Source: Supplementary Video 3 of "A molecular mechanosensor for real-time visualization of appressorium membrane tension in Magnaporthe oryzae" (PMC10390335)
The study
The authors stain the rice blast fungus with N+-BDP, a plasma-membrane molecular rotor, and use fluorescence lifetime imaging (FLIM) to study membrane mechanics in appressoria, the pressurized infection cells used to enter leaves.

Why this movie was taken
To follow one living appressorium of the wild-type strain Guy11 on a glass coverslip, during the period when melanin is made and deposited (4-8 h post-inoculation). Appressoria at 4 h were stained for 5 min with 10 µM N+-BDP and washed. Colour encodes fluorescence lifetime in nanoseconds; the probe is expected to have a longer lifetime in tightly packed, relaxed membrane and a shorter one in stretched membrane. No colour key is printed in the frames (the related figure uses 2-4 ns). The probe stains any membrane it meets. Single panel, ten frames at uneven intervals (0, 13, 31, 48, 65, 83, 109, 125, 138 and 146 min); 0 min is about 4.5 h post-inoculation. Scale bar probably 1 µm, as in the matching figure.

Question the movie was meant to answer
Does the probe's lifetime at the appressorium membrane vary from place to place or over time as the cell develops, and if so how?

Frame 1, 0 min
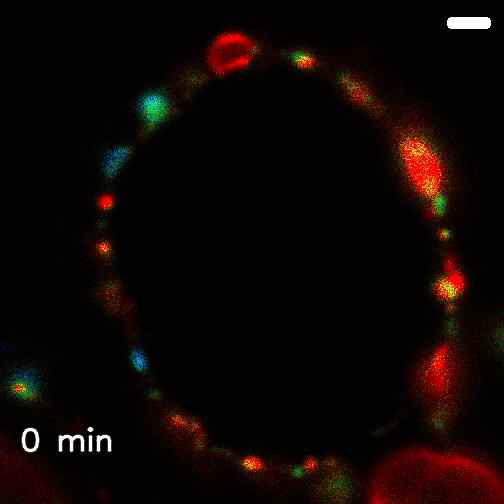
The rice blast appressorium is a dome-shaped infection cell that a germ tube forms on a hard surface. From other work, it lays melanin into its wall, which holds back solutes such as glycerol; water then enters by osmosis, and turgor eventually drives a penetration peg into the leaf. That pressure is borne by the wall and the plasma membrane beneath it. N+-BDP reports how freely its rotor turns between lipids: the group that made it reads long lifetimes as low tension and short ones as high tension (PMC11808454). In model membranes, however, rotor responses to tension depend on lipid composition (PMC8179291), so it is not a pure tension gauge.

At about 4.5 h, this cell, roughly 8 µm wide, carries the probe almost only at its periphery, in separate patches; a companion 4 h cell in the study is stained continuously. Its dark interior suggests little dye has been internalized. If the 2–4 ns key printed in companion recordings applies here, most patches sit near 3.9 ns, as relaxed membrane should, while a few opposite the two largest sit near 2.4–2.8 ns. The membrane environment is already uneven. A hollow, vesicle-like body sits at the rim, and another stained body lies about 2 µm outside the cell, so stain need not mark appressorial plasma membrane. The large stained-edged structure beside the cell is probably conidium or germ tube.

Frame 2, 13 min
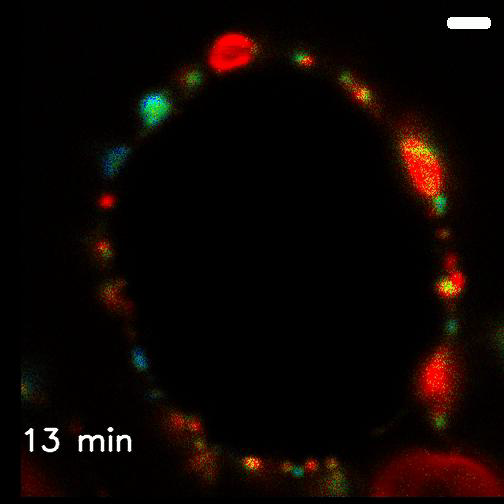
The appressorium keeps its patchy membrane pattern almost intact: nearly every stained patch is still in place with a broadly similar lifetime, and the cell outline has not measurably grown. That does not rule out rising turgor, because a stiff wall can hold pressure without much expansion. The persistence is informative. In a freely mixing membrane, lipids typically diffuse a micrometre within seconds to minutes, so differences between neighbouring patches should blur. Their survival for 13 min suggests that the patches are confined, perhaps by wall attachments or cortical scaffolds, or that some are separate deposits of stained material.

The clearest change is in the vesicle-like body at the rim, whose hollow centre has largely filled with signal while its size and long-lifetime class stay similar. Probably more dye reached its interior, or the focal plane now cuts nearer its cap. A diffuse patch also appears on the rim between the short-lifetime cluster and the stained neighbour, too faint to read as a tension change.

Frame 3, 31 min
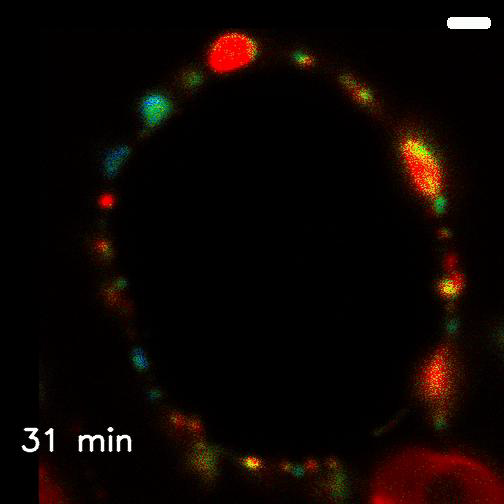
The appressorium keeps its membrane patches in place, but lifetime within several of them begins to shorten. The two largest patches, on the flank nearest the stained neighbouring structure, still belong mostly to the long-lifetime class but now contain more intermediate signal, a fall of only about 0.05 ns on the companion recordings' key. A diffuse patch on the rim between them and the short-lifetime cluster shifts the same way by about 0.2 ns, while the short-lifetime patches opposite barely change. This argues against a uniform instrument drift and suggests local loosening of lipid packing. Higher tension would do that, but so would a change in lipid composition, and bleaching or a small focus shift could also change the mixture sampled.

A thin membrane stretch near the neighbouring structure is clearer, partly bridging a gap in the outline, probably through added dye or better focus. If the neighbour is the germ tube, this could be the membrane at the cross-wall facing it, though that is a guess. The rim vesicle is now completely filled, and its end away from the short-lifetime cluster carries a little intermediate signal. The outline has not grown.

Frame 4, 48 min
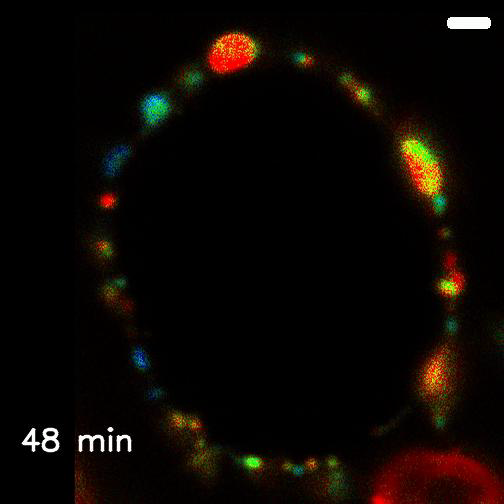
The appressorium's membrane environment now shifts toward shorter lifetime around most of the rim. On the flank nearest the stained neighbour, the upper large patch falls to about 3.6 ns on the companion recordings' key and the lower to about 3.8. A small patch on the adjoining rim becomes almost wholly intermediate, and the short-lifetime patches opposite shorten a little further. The rim vesicle joins in: intermediate signal spreads across the half facing away from the cell interior, although most of it keeps the long class. The thin membrane stretch and the neighbour's stained edge look as they did at 31 min, so refocusing is an unlikely cause.

Shorter lifetime means looser lipid packing. That is what rising turgor should do by stretching the whole membrane, and a shift shared by so many bodies fits it, but gradual lipid remodelling, dye redistribution or bleaching would also fit. One small rim spot and the neighbouring structure stay at the long end of the scale, where a change beyond about 4 ns would not show. Patch positions and cell outline hold, so any added tension comes without visible expansion.

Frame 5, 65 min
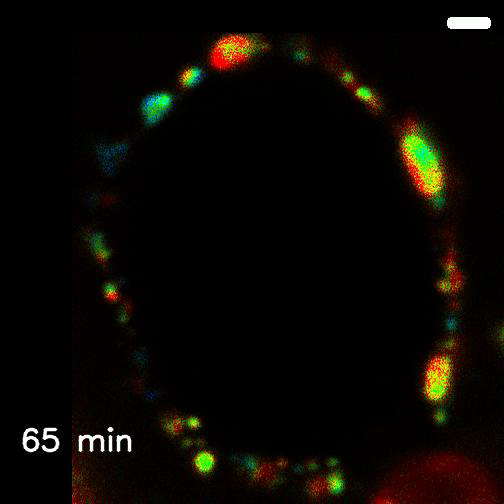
The appressorium's two largest patches, on the flank nearest the stained neighbour, continue to shorten in lifetime; the upper one now has a shorter-lifetime core and an inner edge that lags at the long end. The rim vesicle continues too, keeping its original class mainly at one end. A small body beside the vesicle resolves into two contrasting halves, long and short lifetime side by side. The short-lifetime patches opposite do not follow: the largest drifts slightly back and its neighbours fade, as does one small long-lifetime spot.

Focus has clearly changed, since diffuse patches sharpen into compact spots, the thin membrane stretch disappears and the neighbour's ring becomes a dim disc. Some shifts and all the fading may therefore reflect different membrane being sampled, although the direction in the large patches was already set before the refocus. Rising tension could contribute, but local lipid remodelling would explain the uneven response more easily. The two largest patches are also about 0.6–0.8 µm thick, too broad for one membrane seen edge-on, so they may be folds, vesicles or deposits that report plasma-membrane tension poorly. The outline shows no growth beyond what the new section would give.

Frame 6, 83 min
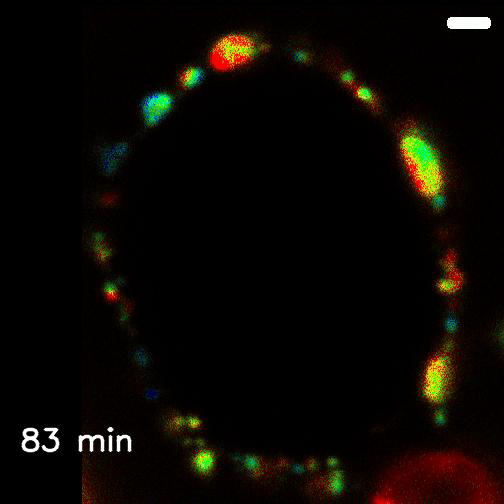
The appressorium's membrane environment changes more slowly now, but the shortening in its two large patches on the flank nearest the stained neighbour holds. The lower patch becomes more uniformly intermediate as its remaining long-lifetime signal shrinks, and the upper patch keeps both its shorter-lifetime core and its lagging inner edge. The neighbouring structure's ring is visible again and a trace of the thin membrane stretch returns, so focus has moved partly back. The patches did not revert with it, so focus alone does not explain their shift, although bleaching remains possible.

The rim vesicle changes little, and the small body beside it still carries two lifetime classes side by side. Such stable local contrast fits confined lipid environments or separate deposits better than a single tension shared around the rim. Slow remodelling, perhaps with some added tension, could explain the patches; the outline shows no measurable expansion.

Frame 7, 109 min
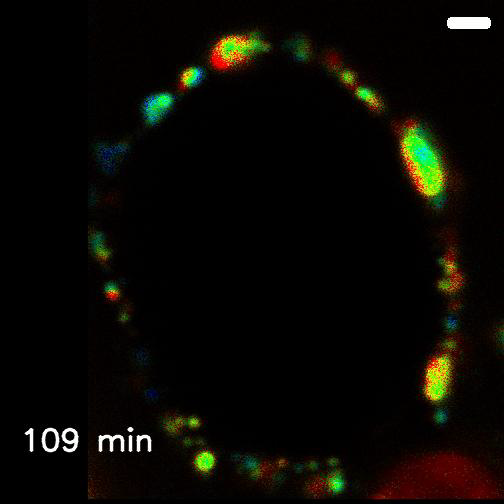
The appressorium's membrane environment moves further toward short lifetime, and most of its stained bodies move together. The upper large patch near the stained neighbour falls most, to about 3.3 ns on the companion recordings' key, as its core strengthens. The lower large patch, about 5 µm away, changes much less, edging down to about 3.5 ns. The rim vesicle falls to about 3.6 ns and shows a clearer tail along the rim, yet one end keeps its original class. Several small spots follow, and the largest short-lifetime patch opposite shortens only slightly.

The neighbour is close to a filled disc again and the thin membrane stretch is faint, as at 65 min. Compared with that similar section, both large patches and the vesicle still have shorter lifetimes, so the change is not simply refocusing. A shared direction fits slowly rising tension, lipid loosening or a changing mix of stained membrane. Turgor pushes equally everywhere, so the unequal size of the response needs something local as well, such as composition, curvature or wall attachment. The small body beside the vesicle still holds two classes, which again favours confined domains or deposits. The cell outline remains unchanged.

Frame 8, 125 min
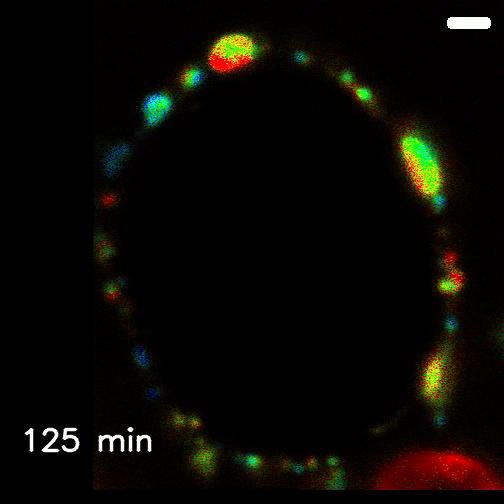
The appressorium's membrane shift toward short lifetime is confirmed as the optical section returns to something like the 48 min one: the neighbour regains its bright edge, the thin membrane stretch reappears, and the lower large patch and a lower-rim spot turn diffuse again. Compared with that earlier similar view, both large patches near the neighbour and the rim vesicle are about 0.25 ns shorter on the companion recordings' key, and several small spots have shortened too. The short-lifetime cluster opposite has hardly moved. The membrane environment has therefore changed over 77 min in most long-lifetime bodies, beyond what focus explains.

The upper patch's core weakens slightly relative to 109 min, which the changed section explains more easily than falling tension. Blurring of the lower patch likewise fits refocusing better than breakdown. The thin stretch meets the lower patch near its inner side; it may be true edge-on plasma membrane, but is too faint for a reliable reading. A long-lifetime spot opposite returns at about half its 48 min brightness, so some dye has probably bleached or left there.

The rim vesicle largely loses its tail, yet it and the small body beside it still hold two lifetime classes. The outline still does not expand.

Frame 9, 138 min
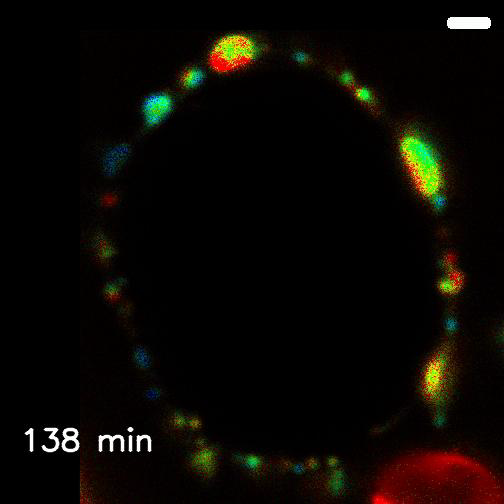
The appressorium's membrane environment stays close to its 125 min state, with small shifts running mostly against the earlier shortening. The largest short-lifetime patch near the rim vesicle and two small spots elsewhere move slightly toward longer lifetime. The vesicle and lower large patch regain a little long-lifetime signal, while the upper large patch barely changes.

The neighbour's sharp edge and the thin membrane stretch both persist, so the optical section is probably similar and these changes are less easily blamed on refocusing. Slightly longer lifetimes are the opposite of rising stretch. Slow lipid exchange or partial relaxation could explain that, but the shifts, about 0.05 ns on the companion recordings' key, are barely above earlier fluctuations. The safer reading is that the shortening pauses here without being undone.

The vesicle and the small body beside it still hold contrasting classes, so confined membrane domains or deposits remain likelier than one tension shared around the rim. The outline is unchanged, which does not exclude turgor borne by a stiff wall.

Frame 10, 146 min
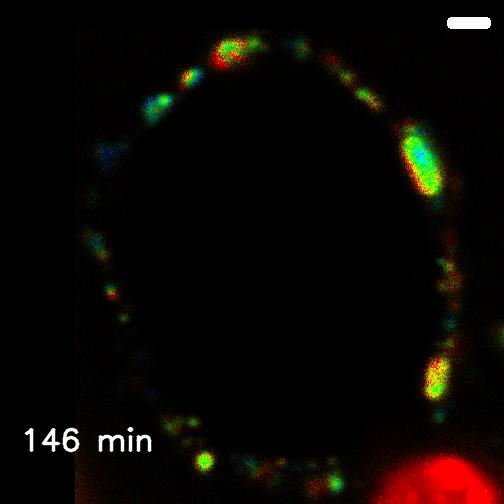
The appressorium ends the movie, nearly 7 h after inoculation, with its patches in place and no measurable expansion, but most of its rim dims. The short-lifetime cluster opposite the large patches fades, and a long-lifetime spot there is nearly lost. The neighbouring structure does the reverse, roughly doubling its brightness in 8 min and filling with signal. A shared fall in illumination cannot explain both. The section has moved, since the thin membrane stretch vanishes and the lower patch and a lower-rim spot sharpen, but at 65 and 109 min the same signs came with a dim neighbour. Dye may therefore be entering the neighbour. If that is the conidium, which in other work dies by autophagy as the appressorium develops (PMC11808454), leakier membranes would be one possible cause; this movie cannot show it.

The upper large patch regains its advanced core and reaches its shortest lifetime, about 3.2 ns on the companion recordings' key; the lower patch and rim vesicle stay near their 109 min values. In both kinds of section, then, these bodies have moved from their starting class and not returned. Rising tension predicts that direction, but lipid remodelling or dye redistribution remains possible. The vesicle and the small body beside it still hold contrasting classes, so confined domains or deposits also shape the pattern.

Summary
The appressorium prepares for leaf entry by melanizing its wall, which in other work retains solutes so that turgor can build. Its plasma membrane lies beneath that wall, and N+-BDP reports how tightly the membrane lipids pack.

From about 4.5 to 7 h after inoculation, this cell kept most of its patches in place, with a dark interior and no measurable expansion. At 0 min, neighbouring patches already differed sharply in lifetime: most were long, a few opposite the two largest were short. The hollow rim vesicle filled by 31 min. From 31 min lifetimes began to shorten in the two large patches near the stained neighbour, and by 48 min in the vesicle and several small spots. The shortening continued to about 109 min and then mostly paused, while the short-lifetime patches opposite changed little. Focus moved between two kinds of section, but comparing like with like (13, 48 and 125 min; 65, 109 and 146 min) shows that the shift held. At 146 min most of the rim dimmed while the neighbour brightened.

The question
Yes, lifetime varies both from place to place and over time. Contrasting classes sit micrometres apart in every frame, and within single bodies at 83, 125 and 146 min. On the 2–4 ns key printed in the study's companion recordings, which I assume applies here, the upper large patch falls from about 3.9 to 3.2–3.3 ns, and the lower patch and vesicle from about 4.0 to 3.6. The group reads long lifetimes as low tension and short ones as high, and describes a uniform, low-tension membrane at 4 h and a tense, heterogeneous one by 24 h (PMC11808454). The direction here fits a membrane coming under stretch as turgor builds. The movie does not prove it: without a tension-free control imaged over the same hours, or proof that the thick patches are plasma membrane, one cell cannot separate tension from lipid composition, bleaching or dye redistribution.

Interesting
The stain marks patches while most of the rim stays faint and the interior dark for 146 min. Companion recordings show continuous stain on a 4 h wild-type cell and on a 24 h melanin-deficient alb1 cell, but a broken ring on a 7.5 h wild-type cell. The maturing, melanized wall may therefore limit dye access. Some patches may instead be deposits outside the membrane: one stained body at 0 min lies about 2 µm off the cell, and the 7.5 h cell has detached short-lifetime spheres. Co-imaging a plasma-membrane GFP marker and an endocytic tracer, with and without the melanin inhibitor tricyclazole, would test this.

The upper large patch becomes internally graded: its inward-facing edge lags near the starting class while the rest shortens (48–146 min). Two membranes or lipid domains might lie side by side. I am fairly sure of the gradient, less of its meaning. Z-stacks, photobleaching recovery and osmotic steps would help; tension should respond quickly and reversibly.

The rim vesicle fills, then gains intermediate signal while one end keeps its class. It could be a secretory or extracellular body taking up dye, but focus could explain the filling. Faster Z-stacks, electron microscopy and secretion markers would test this.

